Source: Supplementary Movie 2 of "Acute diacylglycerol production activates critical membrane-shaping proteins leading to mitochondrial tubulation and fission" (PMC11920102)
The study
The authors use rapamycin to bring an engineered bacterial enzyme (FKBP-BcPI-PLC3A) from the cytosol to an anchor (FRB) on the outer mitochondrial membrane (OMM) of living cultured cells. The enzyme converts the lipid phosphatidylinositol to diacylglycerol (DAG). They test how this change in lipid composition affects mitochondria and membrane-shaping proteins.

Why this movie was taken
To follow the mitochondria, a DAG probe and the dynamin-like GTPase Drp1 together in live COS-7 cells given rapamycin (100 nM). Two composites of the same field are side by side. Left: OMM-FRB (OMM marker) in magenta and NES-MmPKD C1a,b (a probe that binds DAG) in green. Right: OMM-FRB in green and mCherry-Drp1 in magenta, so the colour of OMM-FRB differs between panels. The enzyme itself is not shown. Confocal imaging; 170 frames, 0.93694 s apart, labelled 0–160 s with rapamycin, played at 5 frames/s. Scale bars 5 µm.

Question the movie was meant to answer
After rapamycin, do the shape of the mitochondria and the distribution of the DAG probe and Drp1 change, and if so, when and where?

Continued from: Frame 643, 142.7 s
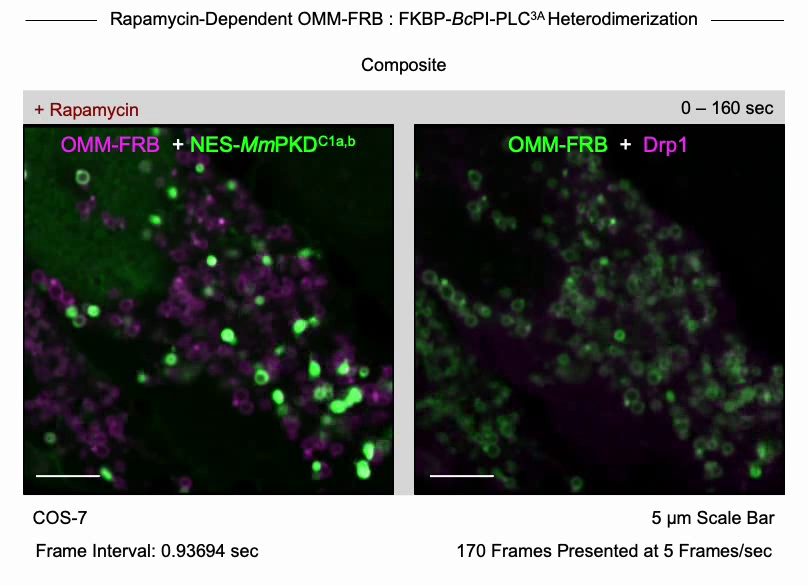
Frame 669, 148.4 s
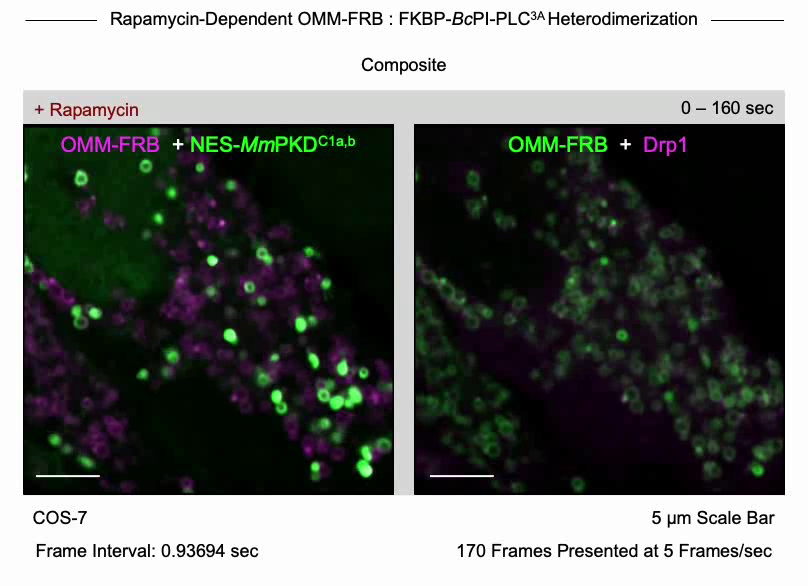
DAG exposure continues in several places at once, and most newly recruited mitochondria show the probe first as a coat on the rim. In the central network a ring without obvious probe at 142.7 s gains a faint coat by 144.7 s, is strong by 146.4 s and stays hollow. Others become visible at the upper left and left edge, and a compact site strengthens at the right edge. The upper-left ring noted earlier brightens further without filling, which again fits DAG in the outer membrane. In the lower-left neighbour, the second faint body is now bright, supporting delayed exposure there.

The lower-right mass I described as joined now resolves into rounded bodies pressed together, with a hollow ring alongside. That makes adhesion or crowding likelier than fusion. A tapered body nearby rounds up, so such deformation is reversible, while a coated ring below the network dims and blurs, probably by leaving focus.

Most rings still lack bright probe, and Drp1 shows no visible gathering on those that gain it.

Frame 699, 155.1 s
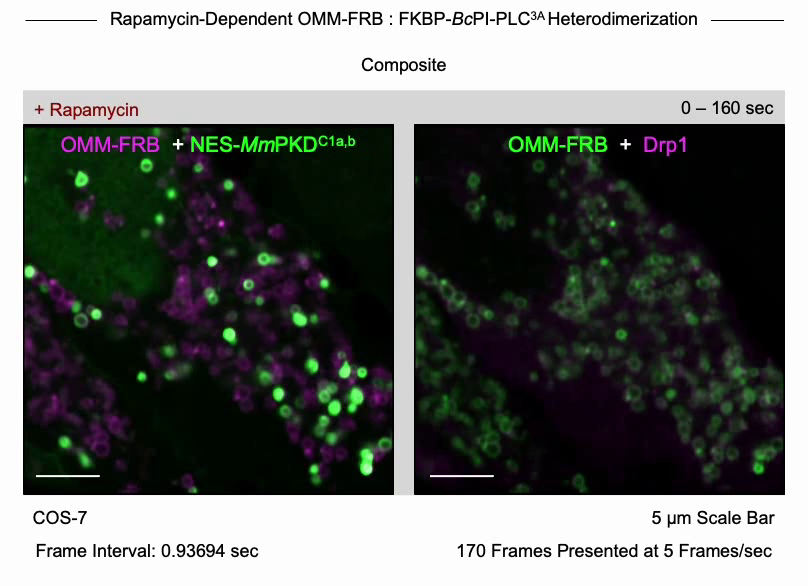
DAG-bearing mitochondria are now mostly rearranging, with only a few new exposures, so the response continues gradually rather than sweeping the whole population. The crowded lower-right bodies separate from about 150 s into distinct round ones, and a coated ring beside another bright body also moves away from it. This supports reversible adhesion or crowding over the fusion I suggested at 142.7 s. A crescent-shaped body nearby rounds up by 155.1 s while another becomes a teardrop, with a small coated ring visible at its tip from about 152 s. Pliable membrane or cytoskeletal pull could explain these shapes; no pinching-off is visible.

In the central network, a faint site strengthens into two adjoining bodies, while one on the upper-right edge fades by about 152 s, probably by leaving focus. Several coated rings stay hollow, but the upper-left ring becomes irregular and partly fills, so its stable coat was not permanent.

Most rings still lack bright probe, and Drp1 gathers visibly on none. Widespread rounding came before most bright DAG exposure but after the faint early probe coat and the loss of most Drp1 foci. A small amount of DAG, and the Drp1 assemblies present at the start, could therefore still have driven it.

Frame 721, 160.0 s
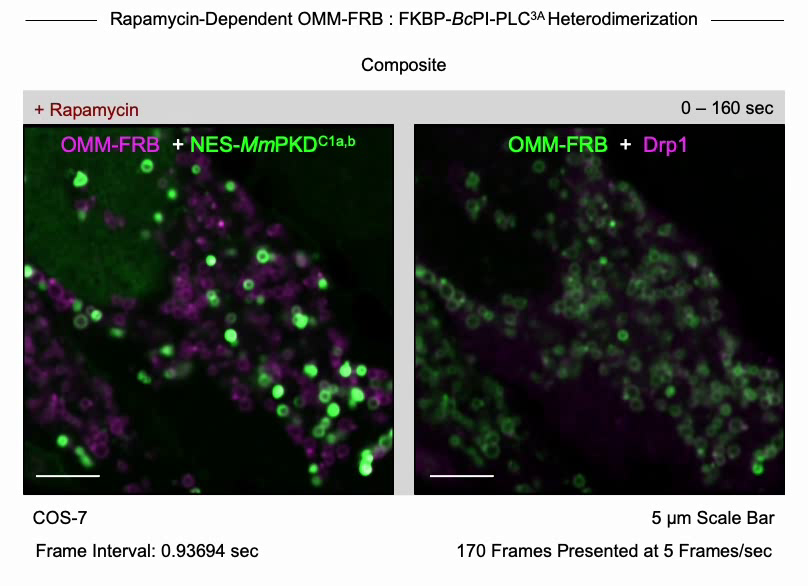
The system ends in a mixed state: nearly all visible mitochondria of the central cell are rounded, but only a minority, some 30 or so, expose enough DAG to hold bright probe. Recruitment has not stopped. In the central network a faint body above a bright filled one, present since about 150 s, resolves by about 157 s into a thinly coated hollow ring. Hazier labelled patches emerge along the network's left and lower edges, either by new exposure or by drifting into focus. The central cell's cytosol now holds well under half its starting probe while the nucleus keeps most of its own, so many rings may be competing for too little probe rather than lacking DAG.

Labelled bodies still reshape. The small separate focus just beyond the central cell's lower-left edge becomes lobed from about 158 s, possibly two bodies coming into view, and the teardrop rounds up without visible pinching, which supports reversible deformation. Several bright rings stay hollow, as stable DAG in the outer membrane would predict.

Drp1 remains diffuse, without gathering on coated or uncoated mitochondria. Rounding therefore precedes bright DAG exposure and needs no general Drp1 build-up. Without an inactive-enzyme or rapamycin-only control, this movie alone cannot assign the cause to DAG, PI loss or another effect of the treatment.

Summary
COS-7 mitochondria normally balance fusion with Drp1-driven fission. Here rapamycin should tether PI-PLC to the outer membrane, converting phosphatidylinositol to DAG. At the start the mitochondria are mainly tubules with many Drp1 foci, and the DAG probe is diffuse in cytosol and nucleus except for Golgi- or endosome-like puncta and a faint trace along some tubules. The first clear response is in Drp1: more than half of its bright foci are gone by 20 s, while tubules persist. By about 38 s a faint probe coat has roughly doubled over central tubules and one bright focus has appeared. Tubules rearrange from then, short or ring-like profiles increase by 52 s, and by 69 s the central cell is widely fragmenting and rounding, nearly complete by 83-92 s, while the lower-left neighbour lags. From about 66 s individual mitochondria gain bright probe within seconds, some as hollow coats consistent with DAG in the outer membrane, others as filled bodies: about 8 by 83 s, 15 by 107 s and over 30 by 160 s. By 137-143 s the neighbour shows its first. Labelled bodies deform, crowd and separate, often reversibly. At 160 s nearly all the central cell's mitochondria are rounded but only a minority are brightly labelled, and Drp1 is mostly diffuse.

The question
The movie answers much of it. Drp1 changes first, losing foci from about 10 s without later accumulating on fragments or DAG-bearing mitochondria; its diffuse signal and the sharpness of the tubules stay nearly steady, so bleaching and focus explain little of this. Mitochondrial shape then clearly changes: compare tubules at 0 s with fragments and rings at 69.3 s and rounded bodies at 106.7 s. The DAG probe shows a faint general rise on tubules by about 38 s and clearly redistributes onto individual mitochondria from about 66 s, so rounding precedes bright recruitment but not all of it. The change starts at the cell's lower edge, where the authors' companion recording of this field shows most enzyme. The movie cannot show whether DAG causes rounding, whether Drp1 is required, or how much is true division, because most scissions are unresolved and no inactive-enzyme control is shown.

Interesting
1. Between 0 and 160 s the central cell's cytosolic probe falls to well under half as mitochondria brighten, while the nuclear pool barely changes. Probe may be running out, so unlabelled rings need not lack DAG, and apparent thresholds could partly reflect competition. Fairly sure of the depletion, since bleaching would dim the nucleus too; unsure how far it limits labelling. Vary probe expression, or assay DAG in isolated mitochondria.

2. Some mitochondria stay coated and hollow while others fill (106.7-160 s). This might separate stable outer-membrane DAG from rupture or collapse. Unsure, since glare and tilting mimic filling. Image in fast 3D with matrix and intermembrane-space markers, then use correlative electron microscopy.

3. Drp1 foci disappear before the tubules round, so loss of a tubular template cannot explain the early decline. Losing phosphatidylinositol or gaining DAG may destabilise Drp1 assemblies, or speed up fission and the disassembly that follows it. Sure of the decline, unsure of the cause. Test inactive enzyme, Drp1-knockout cells, and Drp1 assembly, GTP hydrolysis and cutting on tubules of defined lipid.

